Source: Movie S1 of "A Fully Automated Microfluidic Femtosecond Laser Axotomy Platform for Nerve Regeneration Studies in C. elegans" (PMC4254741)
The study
The authors build a computer-controlled two-layer PDMS chip that handles living C. elegans one at a time, without anaesthetic, so that a laser can cut single axons. Worms in the study are L4 larvae of strain SK4005 (GFP in touch neurons), in M9 buffer; the movie's strain is not stated separately.

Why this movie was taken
It shows the worm-handling part of the automation. The file opens with a title card ("Automated Loading & Immobilization of C. elegans"). The view is a single grey transmitted-light image; no fluorescent marker is shown. The T-shaped trapping area has a sieve, an array of short narrow flow outlets (apparently the comb-like row). A narrow channel, apparently the one from below, connects it to the staging area, which lies between two valves. A flexible membrane (valve V3) over the trapping area can be pressed down; other outlines probably belong to the control layer above. The caption says real time; magnification, scale and clock are not given.

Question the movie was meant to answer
How do worms move and lie in this part of the chip while the automated valves and flows operate?

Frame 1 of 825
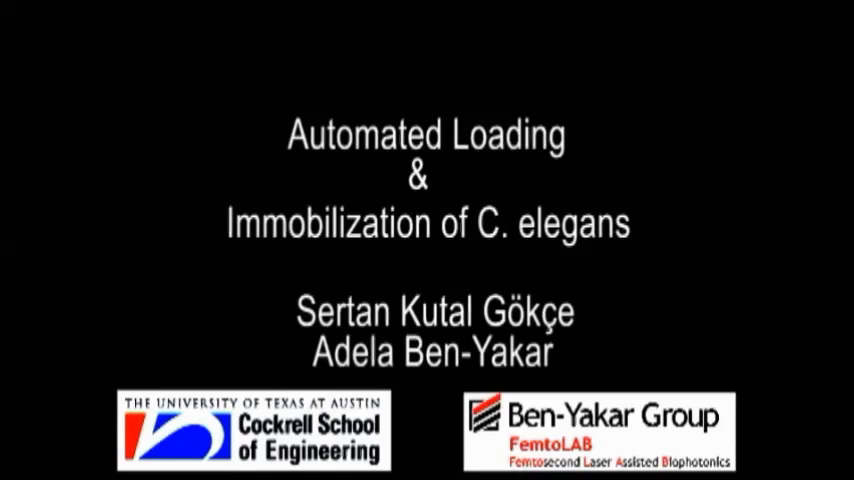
The system is a living, unanaesthetised C. elegans, probably an L4 larva as in the rest of the study, handled inside a microfluidic chip. The worm is a pressurised tube: a flexible cuticle surrounds body-wall muscle that is arranged in dorsal and ventral bands. From other work, motor neurons excite muscle on one side while inhibiting the other, and these alternating contractions send bends along the body, slow for crawling and faster for swimming in liquid such as M9. Six touch receptor neurons run fine processes close under the cuticle and trigger escape when the body is pressed or jolted, so flow, walls and a descending membrane are probably stimuli as well as restraints. A laser can cut one such axon cleanly only if the body holds still, and without anaesthetic the muscles stay able to contract, so stillness has to come from mechanical confinement.

The movie should therefore show how far flow from the staging area carries a worm, how it comes to lie against the sieve, and whether its own movement persists until the membrane presses down. For now only the title card is present, naming loading and immobilization, so no worm is visible and its posture, activity and position remain unknown.

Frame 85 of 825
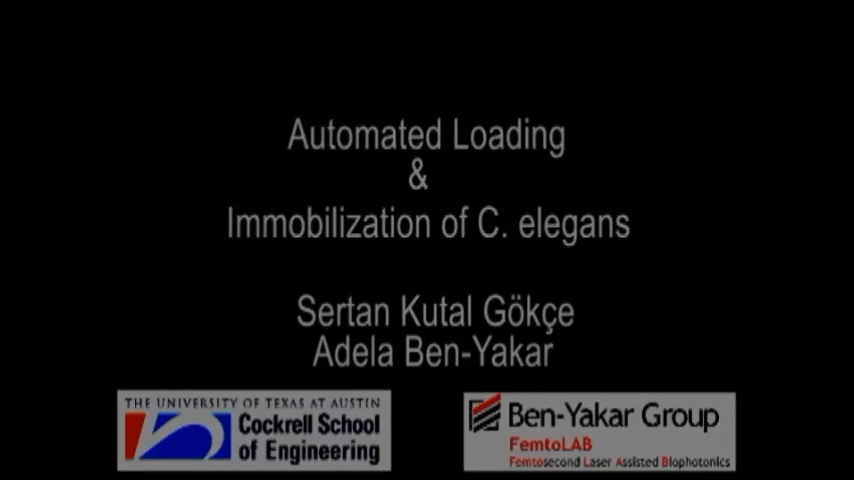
No worm has come into view yet: the title card only fades toward the live recording, so this interval says nothing about the animal's posture, activity or position, and the dimming is an editing transition rather than a biological change.

What the first view of the chip can settle is whether the worm arrives under its own power or as a passenger. A swimming worm would pass alternating dorsal and ventral bends along its body and could change direction or hold its place. A worm carried by flow would travel with the fluid whatever its bending, and would probably be straightened where the narrow channel squeezes it. The two can overlap, because an unanaesthetised animal's motor circuit can keep driving its muscles while the fluid moves it, so transport alone will not show that the worm is inactive.

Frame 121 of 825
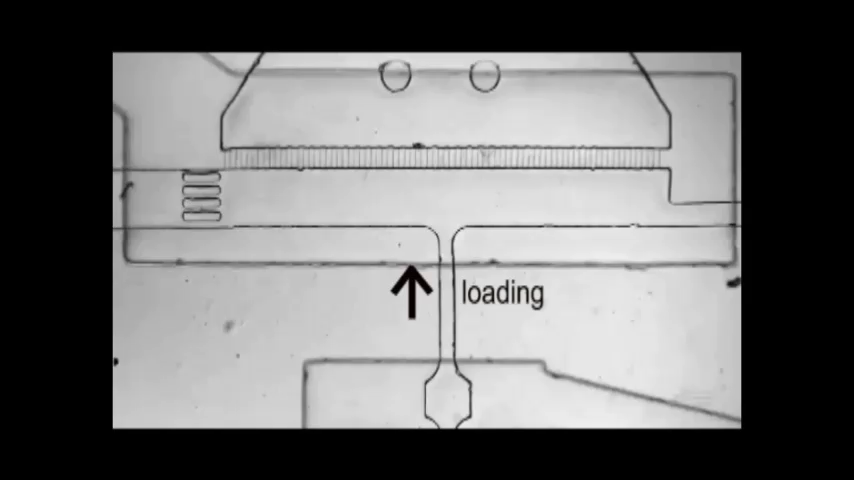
No worm has entered yet. The trapping area, the narrow channel and the part of the staging side in view all look empty, and nothing moves from the first live image to this one. The animal is therefore probably still upstream, out of view. The added arrow and "loading" label give the intended route, up the channel toward the sieve, but no drifting particle shows whether fluid is already flowing.

The empty chip does show what will act on the worm's body. The channel is far narrower than the trapping area, so it should admit a worm only lengthwise and leave little room for the side-to-side bends of swimming. Beyond its mouth the space widens, and an active worm could bend again. The sieve's fine gaps should pass buffer but hold back the body, so flow would probably press the worm along the row. That would restrain the body without stopping its muscles.

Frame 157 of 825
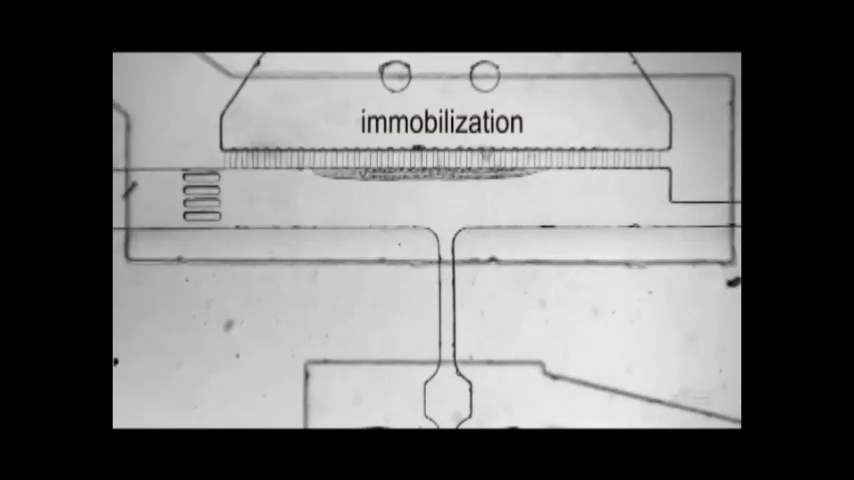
The worm arrives as a passenger and is held straight against the sieve. The chamber is empty at first, then between two successive views the whole body lies lengthwise along the row, both tapered ends past the channel mouth. At ordinary video rates that is a fraction of a second. C. elegans swims at only about 0.12 mm/s in bulk liquid (PMC2430527), so flow probably carried it, unless an edit hides part of the trip. The chamber outlines and an outline crossing the staging area shift in the same step, as if a valve and the membrane moved to let the worm through. Suction through the gaps would flatten the near flank while the free side stays gently bowed.

The body then neither bends nor slides along the row, but over about 34 frames it shortens by roughly 6%, both ends drawing inward as it thickens slightly. Elastic recovery after the trip or weak muscle contraction could do this. The chamber outlines stay put meanwhile, so suction rather than pressing is probably what holds it. Lack of bending does not show that the muscles are silent. One end is paler up to a border with the dark granular gut, about a fifth of the way along, so it is probably the head, whose pharynx lacks gut granules.

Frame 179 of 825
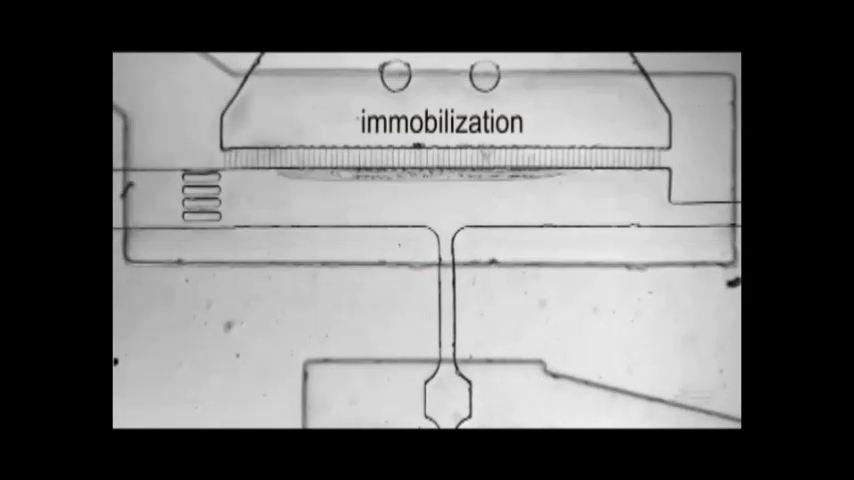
The membrane is probably pressed, released and pressed again, and the worm deforms with it. As the chamber outlines shift, the body lengthens by about 25%, extending at both ends, and its internal texture fades. Six frames later the outlines shift back and it shortens and darkens nearly to its earlier form, staying about 7% longer than before the press. It then stretches again by the current frame. This timing favours outside pressure over muscle contraction, though tips flattened into view may add to the apparent length.

A worm is a fluid-filled tube of nearly constant volume, so squeezing its depth must push tissue sideways or lengthwise. The sieve blocks one flank and the body widens little, so most of the visible spread goes toward head and tail. Recoil probably comes from the elastic cuticle and internal pressure.

No bending appears in the released phase of about 12 frames, so suction may be enough to keep the body straight. The outline across the staging area returns to its pre-loading place at the first press, so the inlet valve has probably shut. The pressed outlines match those of the empty chamber before this worm came, so the membrane was probably already down then and lifted to admit it.

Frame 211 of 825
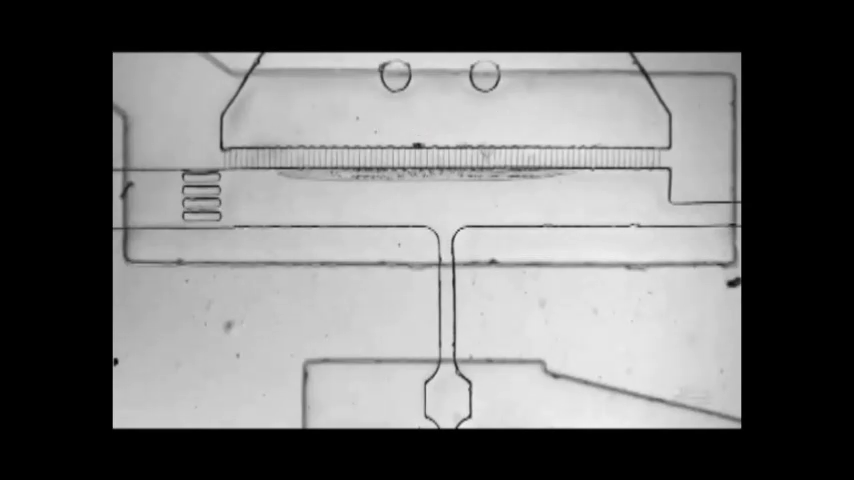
The worm is now held in a steady stretched state: both tips, the free flank and the granular texture of its interior keep their places throughout, with no bend, slide or recoil. Compression, intermittent before, is therefore probably sustained here. Because the body neither lengthens further nor springs back, the membrane's load seems balanced by the cuticle's elastic tension and the internal fluid pressure.

Even the thin ends stay still. Nematode heads are usually the most mobile part of the body, so restraint apparently reaches the tips as well as the midbody. The body-wall muscles may still be contracting against this load without visibly shortening, and the touch neurons are probably being stimulated, but an unlabelled view at this scale shows neither. Such whole-body stillness is what cutting a single axon requires, though movements as small as an axon's width would not be resolved here.

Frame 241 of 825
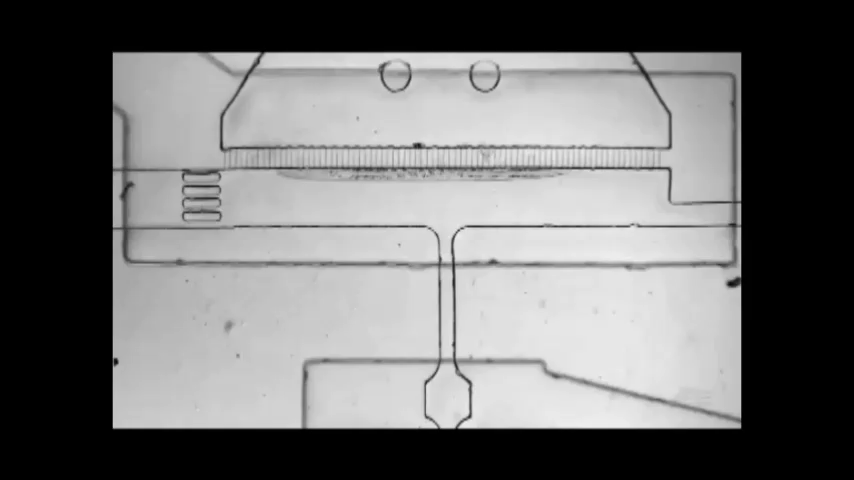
The worm stays locked in the same stretched posture: neither tip, the free flank nor the interior granules shift through the interval, so the restraint probably holds unchanged. Together with the previous interval, this stillness spans about 60 frames. In other work, C. elegans in liquid bends from side to side roughly once or twice a second, so at an ordinary video rate a free worm should have completed at least one bend by now.

The body also does not creep longer, as it might if the cuticle and tissues were yielding under the load, so the balance between compression and the body's elasticity appears stable on this timescale. Stillness alone cannot separate a healthy, restrained animal from one whose muscles have been silenced or injured by pressure. Recoil and renewed bending after release would be the informative test.

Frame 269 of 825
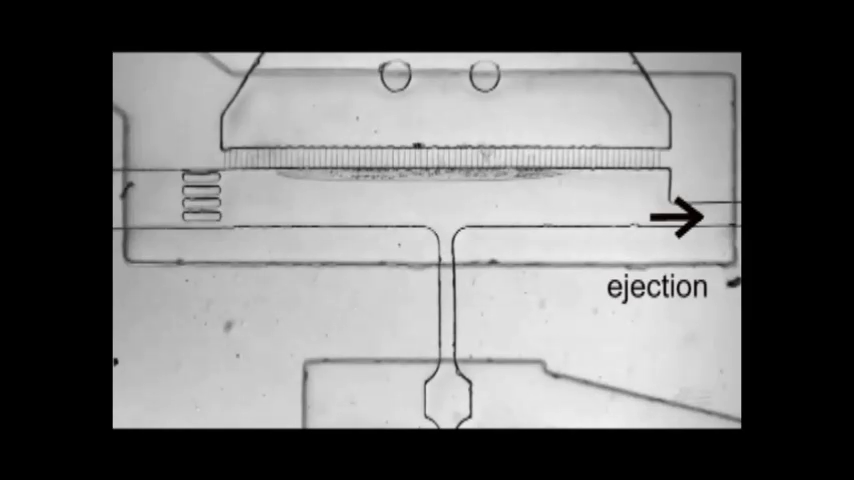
The worm's gut contents move while its outline stays clamped. In two small steps about six frames apart, the dark granules in the middle and outlet-side part of the body slide by roughly 2% of body length toward the outlet-side end. Both tips, the bowed flank and the paler, probably head, end keep their places, and the granules nearest that end hardly move. The chamber outlines are unchanged too, so a change in membrane load is unlikely to be the cause. The "ejection" label therefore marks the intended route out through the side outlet, not the start of release.

This is the first sign of movement inside the compressed animal. The intestine is soft and can be displaced within the body wall, so a contraction of body-wall or gut-associated muscle too weak to change the outline could push its contents tailward. In other work, the defecation cycle moves gut contents with contractions about every 45 seconds in feeding worms, but a single shift cannot identify it here. Passive settling of squeezed contents would look similar.

Leaving will probably require the membrane to lift and flow to push the worm off the gaps. Elastic shortening or bending before it is swept away would be more direct evidence of its condition.

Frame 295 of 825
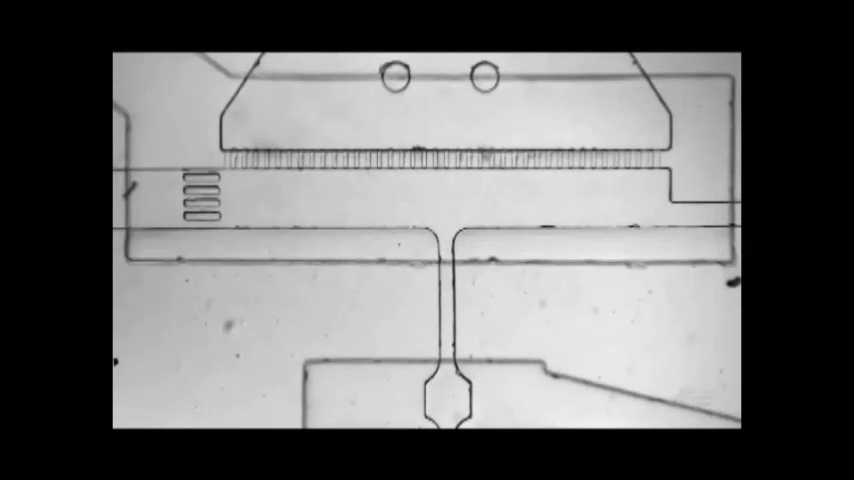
The worm has been released and carried out of the trapping area. It still lies against the sieve at first, but between two successive views it is gone and the chamber stays empty afterward. At ordinary video rates that is a few tenths of a second at most, which favours flushing by flow over swimming, unless an edit hides part of the exit. The chamber outlines shift in the same step, so the membrane probably lifted as suction gave way to an outward flow. The label implies exit by the side outlet, but the passage itself is not visible.

The flank evidently did not stay wedged in the gaps, as expected if a tough, elastic cuticle bridges them. No shed tissue or body contents appear along the row, weak evidence against gross rupture, though fluid could have swept them away.

Neither recoil nor renewed bending can be seen before the worm disappears, so the test proposed earlier remains unanswered: rapid ejection does not show whether its nerves and muscles recovered.

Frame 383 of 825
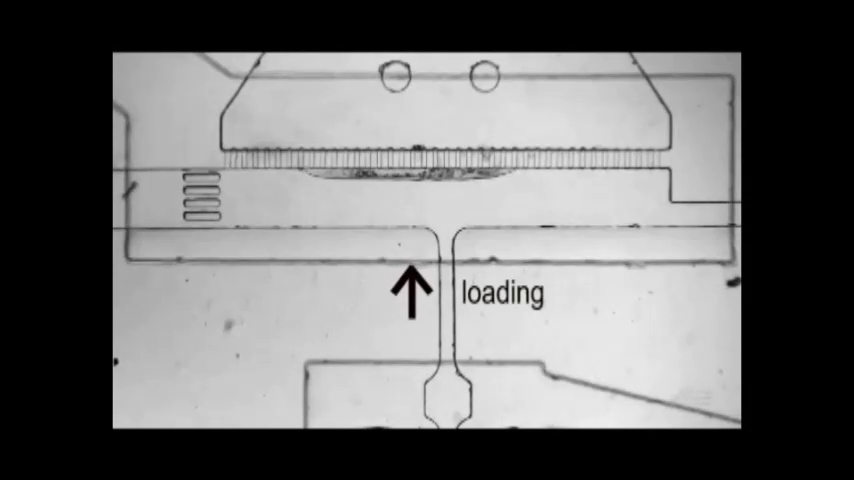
A worm again lies straight along the sieve, so the flow and narrow gaps probably impose this posture, whatever bend the animal was making on entry. The chamber stays empty well into the second "loading" step; then, between two successive views, the whole body is against the row with both tapered ends held close. That speed again favours transport by flow. It is probably a new worm, though the ejected one returning cannot be excluded.

The dark, granular material inside is probably mostly intestine, whose cells store granules of fat and other material. Over the next 18 frames the body neither bends nor slides, but like the first worm it becomes slightly shorter, by about 3%, while one fuzzy tip grows distinct. Elastic recovery, weak contraction or settling could explain this.

The chamber outlines shift while it is still empty, to the pattern seen when the first worm was stretched, and return as this worm appears; the outline across the staging area shifts with its arrival, as at the first loading. The membrane is therefore probably pressed onto the empty chamber between worms and lifts as the inlet valve opens. The emptied chamber looked close to this holding state, which supports release of the first worm by lifting the membrane.

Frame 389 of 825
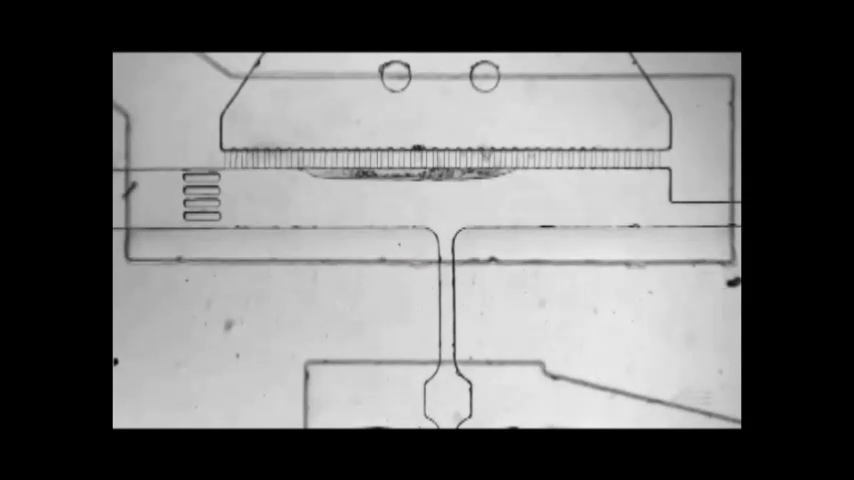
The worm stays held straight along the sieve: both tapered ends, the bowed free flank and the dark gut granules keep their places. Only the "loading" label disappears, which marks a step in the presentation rather than anything the animal does.

Six frames are too few to test for a swimming bend on their own. Added to the frames since arrival, they make about 24. Worms in bulk liquid bend at about 1.5 cycles a second (PMC2430527), so at an ordinary video rate that is a little over one swimming cycle. A free worm would probably have bent visibly by now, so restraint is the likelier reason for the lack of bending, although a pause in its motor activity is possible.

The body neither lengthens nor fades in texture, as the first worm did when it was probably squeezed, so no new change in membrane load is evident. A stretch at the next step would help separate compression from suction.

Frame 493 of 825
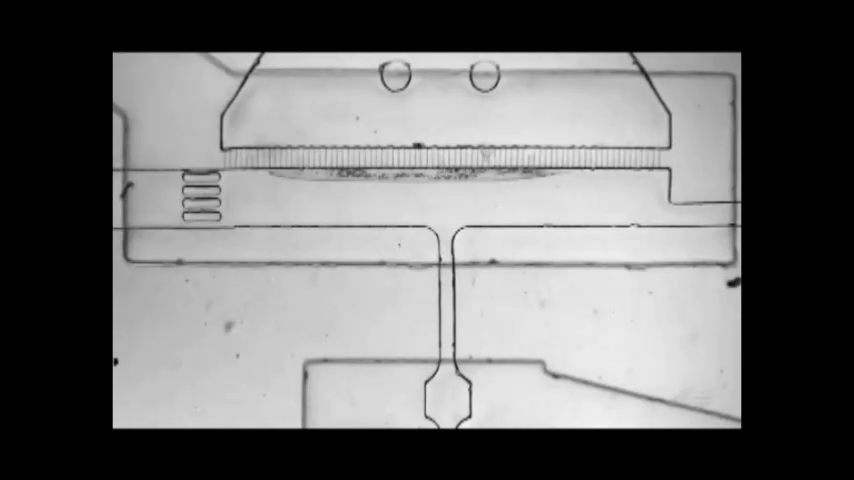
The membrane squeezes the worm, lets go briefly and squeezes it again, and the body follows each time, the stretch the last note proposed as a test. Just after the "immobilization" label appears, the chamber outlines shift and both ends extend along the sieve, lengthening the visible body by about 36%. Six frames later the outlines return and the body recoils, though not fully: it stays 7-13% longer than before, mostly at the end farther from the paler, probably head, end. A second press 12 frames after that stretches it to about 40% over its starting length. The body barely widens, so tissue displaced from its depth probably moves mainly toward head and tail, though flattening may also reveal tips that were hard to see. The dark gut granules spread out and look paler, as expected if the intestine is thinned with the body wall.

This matches the first worm's press, release and press, so the brief release is probably part of the automated routine. It separates the two restraints better: suction held the shorter body straight first, and compression then deformed it. The staging-area outline returns at the first press, so the inlet has probably shut.

The body then keeps its form for about 74 frames, without bends, sliding or obvious creep. Load and body elasticity thus reach a stable balance, though whether the muscles still contract remains unseen.

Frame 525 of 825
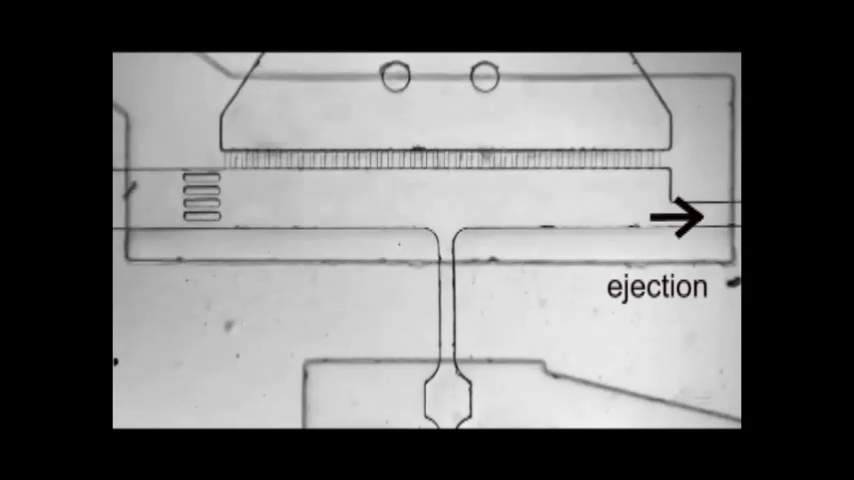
The second worm is released and swept out, again as a passenger. It stays stretched against the sieve for most of the interval, even after the "ejection" label appears, then is gone between two successive views, probably a few tenths of a second at most. To leave by the labelled outlet, its trailing end would have to travel more than a body length in that time. C. elegans swims at only about 0.12 mm/s in bulk liquid (PMC2430527), so flow probably carried it, though neither the exit itself nor a possible edit can be seen.

The chamber outlines shift as the worm disappears, reversing the change that accompanied its stretching, so the membrane probably lifted. They move slightly beyond their position during the suction-held phase, as might happen if outward flow fills the chamber where suction had drawn it down.

The body was stable under load until the last view of it, and no tissue remains on the sieve. Recoil and bending go unseen, so recovery of nerve and muscle function is still untested.

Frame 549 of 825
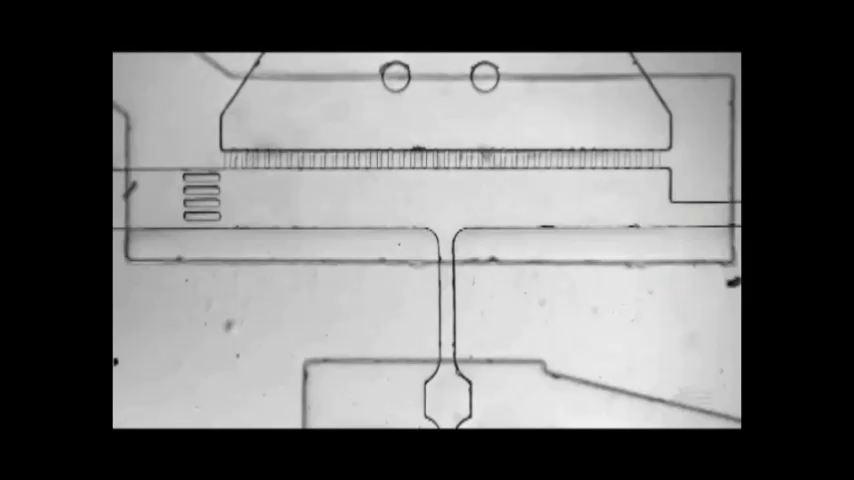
No worm is in the trapping area during these 24 frames, probably about a second, and only the "ejection" label disappears. The second worm neither drifts nor swims back from the outlet. In other work, C. elegans in liquid advances only a fraction of a body length with each bend, so even an active animal would struggle to return against an outward flow. A closed outlet valve or distance could equally keep it away, and with no drifting particle in view, whether fluid is still moving cannot be judged.

The sieve stays clear, with no cuticle, tissue or gut contents drifting off it, which adds slightly to the weak evidence against gross rupture. It says nothing about finer damage to muscles or to the touch neurons' thin processes. The next worm, if one is loaded, is probably still upstream; a third straight posture against the row would strengthen the case that flow imposes it.

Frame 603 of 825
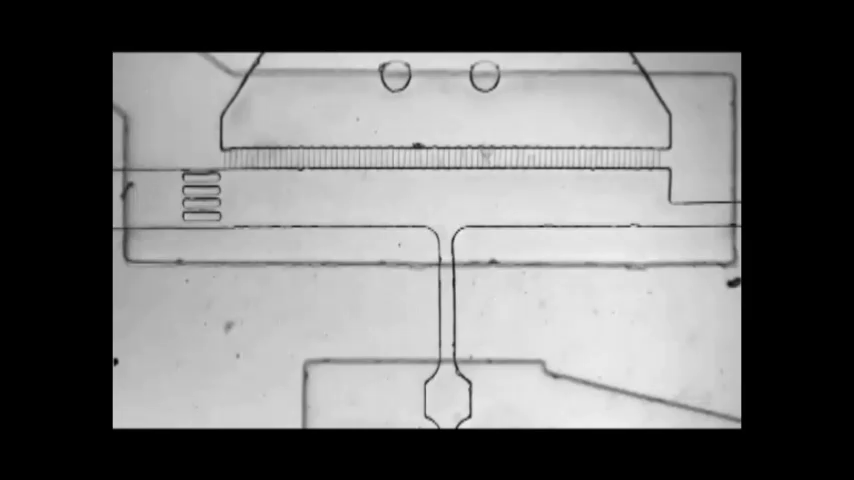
No worm enters during this interval; instead the chip probably presses its membrane onto an empty trapping area. The chamber and sieve outlines hold steady at first, then shift in a single step and stay shifted. The surrounding specks and the staging-side outlines do not move, so this is local deformation of the chip, not camera movement.

The shift resembles the one seen when the second worm was stretched, and the one that came while the chamber was empty before that worm arrived. The chip can therefore take on its apparently compressed state with no worm present, so outline shifts alone cannot show that an animal is being squeezed; the worm's own stretching is still needed.

Pressing now may limit flow through the trapping area while the next worm is positioned upstream. That is a guess, as no fluid movement can be seen, but the outline across the staging area, which shifted while both earlier worms were loaded, stays in its other position, as expected if the inlet is still shut. If the cycle repeats, the membrane should lift as a worm arrives straight along the sieve.

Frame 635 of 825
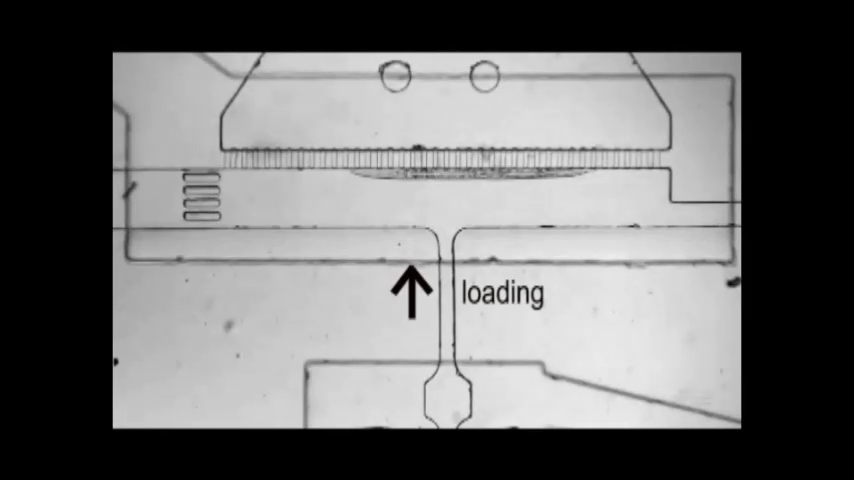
A third loading puts a worm straight along the sieve, strengthening the case that flow, rather than the animal's own movement, sets this posture. The chamber is still empty when the "loading" label appears; within about four frames, and between two successive views, the whole body lies against the gaps on both sides of the channel mouth. A worm leaving the narrow channel lengthwise must turn through about a right angle to lie this way, so outflow through the sieve probably swings its flexible body round, though the turn itself is not seen.

The chamber outlines reverse their earlier shift as the worm arrives, and the outline across the staging area shifts too, as at both earlier loadings. This fits the prediction that the membrane would lift, probably as the inlet valve opens, and supports its use to hold back flow between loadings.

The flank and granular interior then show no bend for 20 frames, though the body shortens by 2-3% as both ends draw in, as the earlier worms did. That is too short to rule out a pause in activity, and stretching under the next press remains the test for compression. Whether this is a new animal is unknown.

